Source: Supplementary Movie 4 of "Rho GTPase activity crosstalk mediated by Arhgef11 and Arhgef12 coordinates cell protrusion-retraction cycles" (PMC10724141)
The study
The authors examine how the activities of the Rho GTPases Rac, Rho and Cdc42 influence each other in living mammalian cells, and how this relates to changes in cell shape and migration.

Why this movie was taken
It is part of the basic description of Rac activity in an unperturbed, spontaneously migrating A431 cell (human line), plated on fibronectin. Single panel, two-colour overlay, TIRF microscopy, which shows mainly the part of the cell close to the glass. Green: improved Rac activity sensor (mCherry-3xp67phox GBD), which binds active Rac; more signal at the plasma membrane reports more active Rac. Magenta: cytosolic volume marker (mCitrine), showing the cell attachment area. Overlap looks pale or white. Stated frame rate 6 per min; printed clock (min:s) runs from 00:00 to 14:50, but the file has 77 frames, so the spacing in the file may differ slightly from 10 s. No scale bar; the paper gives 0.26 µm/pixel for its images, not confirmed for this file.

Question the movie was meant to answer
Where and when does the Rac sensor signal change in the cell, and how does this relate, if at all, to movements of the cell edge?

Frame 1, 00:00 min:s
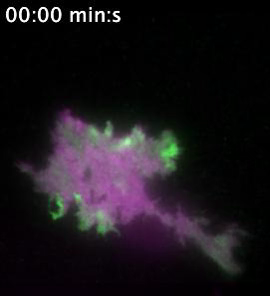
This A431 epidermoid carcinoma cell crawls on fibronectin by extending flat, actin-filled protrusions, gripping the matrix, and pulling in other margins. Rac is a membrane-associated switch: exchange factors load it with GTP, and GAPs turn it off. In many migrating cells, active Rac drives branched actin assembly through the WAVE complex and Arp2/3, pushing the edge outward, while Rho promotes myosin contraction. The sensor's p67phox domains bind Rac-GTP and so gather where Rac is active, while the cytosolic mCitrine reports the attached area. The movie asks whether Rac activity rises and falls together with edge movement.

At the start, Rac activity is split among several competing sites rather than concentrated at one front. The sensor is enriched in small lobes along one long margin, most strongly in the lobe at its end, and in a ring-like patch and further lobes on the opposite margin. The central attached area and one pointed corner are sensor-poor. A narrow arm ending in a fan carries only modest signal; it could be a retracting tail or a second, weaker front. The diffuse volume signal beside its neck is probably cell body lying above the glass. The lobes look like protrusions, but one frame cannot show whether they are advancing.

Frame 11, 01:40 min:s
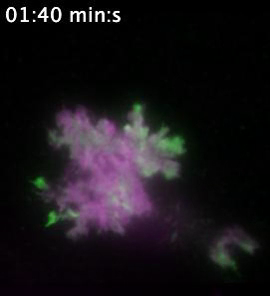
Rac is firing in short local pulses, each lasting tens of seconds, so no single front is established. The strongest lobe loses most of its sensor enrichment within 20 s while a narrow projection beside it lights up at its tip and lengthens. About a minute later the first lobe regains Rac, broadly and then toward its tip, as its edge moves slightly outward. Such cycling probably reflects local positive feedback followed by GAP-driven or other delayed inhibition. A sensor patch also appears in the attached interior, so not every pulse accompanies edge movement.

The opposite flank meanwhile loses adhesion and becomes indented, leaving Rac-rich tips beyond it. Rho-driven contraction could do this, but Rho is not imaged.

The arm's neck disappears from the evanescent field, probably lifting rather than severing, yet the fan beyond it runs a Rac cycle of its own. One prong fires strongly at 00:40 and pushes outward; by 00:50 the enrichment is gone, but attached membrane has filled the space between the prongs. From 01:10 the fan hollows into a crescent, with weaker flashes on its other limb. That favours a second front over a passive tail.

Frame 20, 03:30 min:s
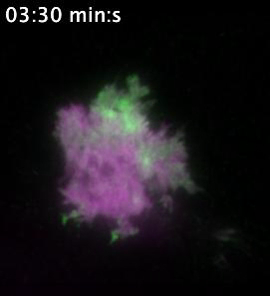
Rac activity is now concentrating along one side of the cell, where separate projections widen into continuous protruding sheets. The lobe nearest the arm fires strongly by 02:10, spreads, and joins its neighbour in a broad Rac-rich fan by 02:50. By 03:20 its sensor enrichment has largely gone, but most of the new area remains attached. High Rac therefore accompanies expansion here but is not needed at that level to hold the ground, perhaps because adhesions have formed.

The narrow projection farther along the margin protrudes during the same period: its tip stays Rac-rich as it lengthens up to 02:40, its base pulses, and a second tip appears beside it by 02:20. As the fan quiets, a Rac patch ignites between the two tips at 03:10, and by 03:30 the gap has filled with Rac-rich attached membrane, probably through branched actin assembly. Some enrichment lies behind the edge, so Rac activity is not confined to the advancing rim.

The outlying tips on the opposite flank lose Rac, then contact, one of them after a last strong flare at 01:50. The distant fan fades to streaks by 02:30 despite brief Rac flashes near the arm, so the second front I proposed is failing and now resembles a detaching tail.

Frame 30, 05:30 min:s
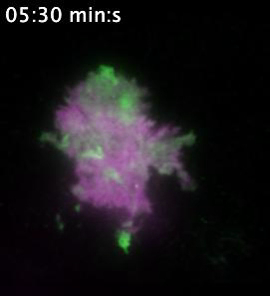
The cell is favouring one margin as its front, because Rac pulses keep returning there. The sheet there quiets by 04:10 while Rac rises in two flanking lobes. The lobe on the arm side extends into the notch, then loses enrichment by 04:30 while much of its area stays attached, again separating gain of ground from holding it. After this lull, patches fire at the front by 04:50, broaden into one Rac-rich sheet by 05:10, and the centre pushes farther out by 05:30. This fits positive feedback and then recovery from inhibition.

On the far flank a strong pulse runs the other way. Rac spots at the margin by 03:50 give way to patches farther inside the attached area, which become one large patch at 04:20 while the margin beside it breaks up into outlying contacts; the patch has mostly collapsed 10 s later. Another interior patch at 04:50 is followed by a streak lying deeper by 05:10. These could be ventral Rac and actin waves or membrane folds; either way, Rac signal is high where no edge advances.

The rear narrows, probably by contraction and adhesion loss, yet new outlying tips flare there. One is intensely Rac-rich without spreading into a sheet, though thinness may exaggerate its contrast, since membrane outweighs cytosol there. The distant fan has nearly vanished.

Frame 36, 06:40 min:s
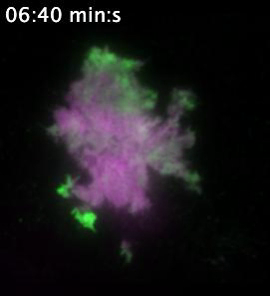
The cell pushes its front forward through repeated Rac pulses rather than one lasting Rac-high zone. Rac first lines one side of the leading rim, then breaks into patches by 05:50. By 06:10 the rim has quieted and Rac signal is broad and strongest near the sheet's base, away from the advancing edge. New rim pulses from 06:20 accompany the largest advance, probably through renewed branched actin assembly.

In the notch beside the front, a Rac patch ignites by 06:10 and rides the tip of a lengthening projection. By 06:40 its sensor signal has weakened while the stalk stays attached, so extension again outlasts the Rac peak.

The intense rear tip loses Rac and shrinks to a remnant, while two other rear contacts flare, one expanding by 06:40. The front is favoured, but the rear remains excitable. Its islands are probably joined to the cell above the evanescent field. The interior streaks have vanished.

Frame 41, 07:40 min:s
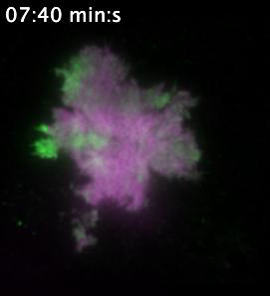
The cell is now shifting protrusive activity from its established front to its flanks. The last Rac pulse there narrows by 06:50 to two patches, one on a shoulder and one facing the notch. The front stops advancing by 07:10; its tip stays attached, but the shoulder fades and draws back, so ground gained is not always held. The notch-side patch instead rides a projection into the notch.

On the arm-side flank, Rac rises sharply at the margin from 07:10. The projections broaden and merge into a rounded sheet, and the notch largely fills from both sides, before the flank's signal drops by 07:40. On the opposite flank, a tip ignites by 07:10 and keeps pushing outward with strong Rac, probably powered by branched actin. A Rac band appears in the attached interior behind it by 07:30, without any edge there; it could be a ventral actin wave or a membrane fold.

At the rear, an island spreads, dims, flares distally at 07:20 and fades again while still attached. The farthest remnant vanishes. The front dominance I inferred earlier was therefore transient, and a new Rac patch is now widening the front's other side.

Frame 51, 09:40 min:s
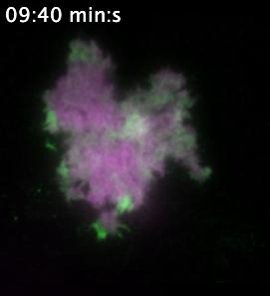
The cell is filling in its rear-side flank, apparently by a Rac wave that starts in the attached interior and reaches the edge. The band seen there at 07:40 condenses by 07:50 into an intense interior patch about twice as large, which extends into the notch by 08:10, while the neighbouring outer tip quiets to thin spikes and then withdraws. This favours an excitable ventral wave over a static fold, although no actin marker confirms it. The patch is largely spent by 08:40, yet most of the new ground stays attached. Its remaining Rac follows a hooked projection that curls around a gap and by 09:40 nearly encloses it.

The front lobe narrows as a cleft deepens between it and the arm-side flank, where a Rac-rich tip extends by 09:10 and has quieted by 09:40, leaving a broad lobe. A new interior patch lies near the cleft's base.

The rear islands flare, then one becomes joined to the body by a visible attached neck, supporting my earlier guess that they were never severed.

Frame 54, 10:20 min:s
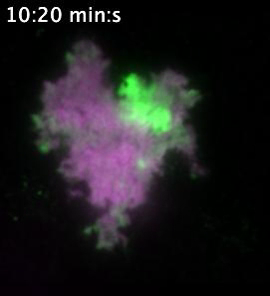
The cell now sends a strong Rac wave out of the interior patch at the cleft's base. The patch spreads to the adjoining edge of the arm-side flank by 09:50, and by 10:10 much of that region is intensely Rac-active and bulges into the cleft. By 10:20 the tip extends farther while a second bright zone moves deeper into the flank, where there is no edge to push. The sensor signal far outstrips the volume marker, so closer contact alone is an unlikely explanation. This strengthens the excitable-wave idea: protrusion is probably one outcome when a self-amplifying Rac wave meets a margin.

Elsewhere, smaller pulses again leave attached area behind. On the opposite flank, an outlying contact flares, broadens and joins the body as its Rac fades; the rear extension spreads similarly. But the hooked projection loses Rac and withdraws, opening up the gap it had nearly enclosed, so its gain was temporary. The arm-side tip also thins and dims.

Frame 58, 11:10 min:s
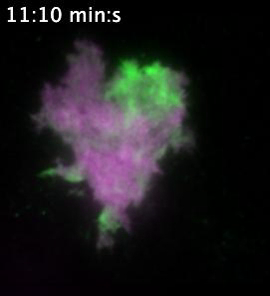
The cell converts the interior Rac wave into a broad advancing sheet on its arm-side flank. The wave splits: one branch divides into two Rac-rich tips by 10:30, which broaden and join at their bases by 10:40. The other reaches the flank's outer margin, which bulges slightly at 10:50 and pulls back by 11:10, as the Rac shifts along the margin into the sheet's shoulder. This weakens my idea that a wave meeting an edge will usually protrude. By 11:10 Rac is concentrated across the outer part of the sheet, which has advanced beyond its earlier tips, while the region where the wave was brightest is sensor-poor but still attached. This outward clearing probably reflects delayed inhibition, perhaps GAP recruitment, leaving a refractory zone behind.

The gain is directional: the arm-side trailing tips lose contact, and the former front stays Rac-poor and narrow. Across the cell, a Rac-rich spike ignites by 10:50 as older contacts nearby vanish. The rear extension shrinks, then flares near its neck by 11:10, so distant margins remain excitable.

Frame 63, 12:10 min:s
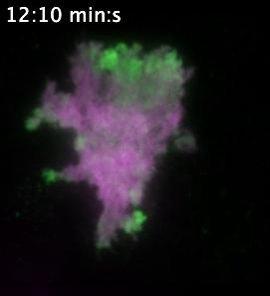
The cell merges its advancing arm-side sheet with the former front, closing the cleft between them. The sheet keeps high Rac for about a minute, though its hot spots shift: its outer shoulder fades after 11:20 while two distal lobes persist. The inner lobe then spreads sideways by 11:50 and bridges the cleft by 12:10, with Rac strongest beside the junction. The former front stays mostly Rac-poor, so the sheet probably drives this closure through branched actin assembly. A Rac streak reaches back to the sheet's base at 11:50, so the refractory zone I proposed must be brief or incomplete; by 12:10 the base has cleared again.

Small interior Rac patches at 11:20–11:30 die without reaching an edge. At the rear, Rac passes from the neck to a side lobe, which extends while the quieted neck broadens its attachment. On the far flank the spike loses Rac and shortens, then re-fires and extends, while another corner protrudes. An arm-side contact also flares briefly, so trailing margins remain excitable.

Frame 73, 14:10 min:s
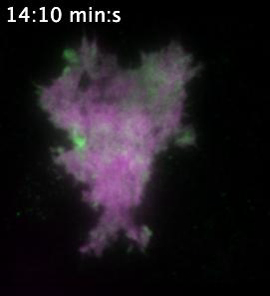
The cell shifts protrusion from the merged front to its far flank. The sheet's inner lobe loses its strong Rac by 12:40, then draws back, leaving spikes that may be retraction fibres and a broad indentation by 14:10. The cleft closure I reported therefore did not last. The outer lobe re-fires from 13:10 to 13:40 and has quieted by 14:10, keeping its ground, so neighbouring parts of one sheet cycle independently.

On the far flank, the spike quiets, while an interior Rac band brightens at 12:40 and has largely faded at 12:50. The nearby margin is still quiet then, but by 13:10 it is intensely Rac-active at two sites. No visible wave connects them, so this pulse probably started at the edge itself. The flank widens and most of it stays attached as Rac wanes. Nearby, a Rac-rich tip broadens by 13:30, and Rac lines the corner's outer rim by 13:40. The corner becomes a rounded sheet that fills most of the notch beside the former front, probably through branched actin assembly.

The rear loses its Rac hot spot and remains attached as two prongs.

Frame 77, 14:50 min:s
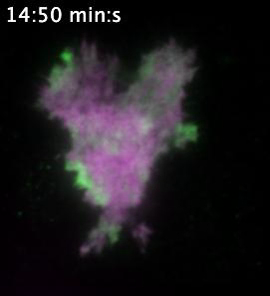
The cell ends with Rac pulses scattered around its margins while the merged front comes apart. The indentation left by the inner lobe deepens into a cleft. The Rac-poor outer lobe holds its tip but now stands out as a broad arm.

On the far flank, the Rac patch in the notch dwindles by 14:40 with almost no net edge advance. A second patch rises rearward at 14:20 and becomes an intense marginal band by 14:50. It fills out that edge slightly while the neighbouring tip withdraws, so a strong pulse does not always buy much ground, at least in its first seconds. Beside the former front, Rac re-fires along the corner's rim from 14:30, and the sheet keeps filling in.

At the rear, one prong quiets and its neck leaves the evanescent field, while the other gains Rac. The arm-side contact flares at 14:50. The whole periphery therefore remains excitable, probably through local feedback and delayed inhibition, while the narrow rear still lies opposite the broad protrusive side.

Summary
This A431 cell explores fibronectin through short, local Rac pulses, each lasting tens of seconds to about a minute. Active Rac probably drives branched actin assembly through WAVE and Arp2/3, with local feedback starting pulses and delayed inhibition ending them; neither actin nor these regulators were imaged.

At 00:00, Rac is enriched in competing lobes on opposite margins. The distant fan fires and spreads at 00:40, then loses contact, almost completely by 05:30. By 02:50, projections merge into a Rac-rich sheet, and repeated pulses push a front outward between 04:50 and 06:40. From 07:10 activity shifts to the flanks. An interior patch, present at 09:40, spreads into the arm-side flank by 10:20, and this flank becomes a broad Rac-rich sheet by 11:10. It bridges the cleft to the former front by 12:10, then partly withdraws by 14:10. At 14:50, pulses are scattered around the margin.

Individual pulses wander, but a broad protrusive side persists opposite a narrowing rear. The attached body shifts by about a quarter of its length away from the rear, nearly all before 11:00.

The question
At the margin, Rac signal is closely coupled to advance. The sensor-to-volume ratio beside advancing edges rises from about 1.0 half a minute earlier to about 1.26 as the edge moves, then returns to about 1.0 within 30–40 s; still edges stay near 0.9. About four-fifths of the most Rac-rich edge zones are advancing, against a third of all edge zones. Rac peaks within about 10 s of the movement. In the study's movie of a Rho sensor, the same comparison gives the opposite sign, so thin edges alone do not explain it; its second Rac cell, in a noisier movie, shows a weaker link. FRET work instead found Rac1-GTP rising before protrusion and dipping at peak speed (PMC8942371).

Signal commonly falls while new ground stays attached (03:20, 14:10). Withdrawing edges have no more Rac than still ones, but had somewhat more 30–60 s earlier, so withdrawal tends to come after a pulse has passed.

The exceptions are informative. Rac is also high well behind the edge, as in the 04:20 patch and the 05:30 streaks; one wave branch gives only a brief bulge (10:50), and a notch patch almost no advance (14:40). One cell at 10 s sampling, with occasional 20 s gaps, cannot show that Rac causes protrusion, and TIRF can confuse withdrawal with lifting.

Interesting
First, Rac patches sometimes arise inside the attached area and spread to an edge (07:40–08:10, 09:40–11:10), while an earlier one moves from the margin inward (03:50–04:20). This could reflect excitable ventral waves; ventral actin waves containing Arp2/3 and WAVE are known in other cells (PMC3206032). I am fairly confident of spread, less so of mechanism. Faster imaging with an actin or WAVE marker and a membrane marker would separate waves from folds; local optogenetic Rac activation could test propagation.

Second, ground gained usually outlasts the Rac peak, but some is later lost (10:20, 14:10). Adhesion maturation might decide which areas persist, and Rho might end others. The pattern is clear, the explanation a guess; imaging paxillin and a Rho sensor, with myosin or integrin perturbation, would test it.

Third, rear contacts that look isolated flare repeatedly (05:30, 09:40), as does the fan after its neck has lifted. They may stay connected above the evanescent field and retain their own excitability. Reattachment makes connection likely; local regulation is uncertain. Combining confocal volumes with TIRF, plus photobleaching for exchange, would test connection, and local Rac activation would test excitability.

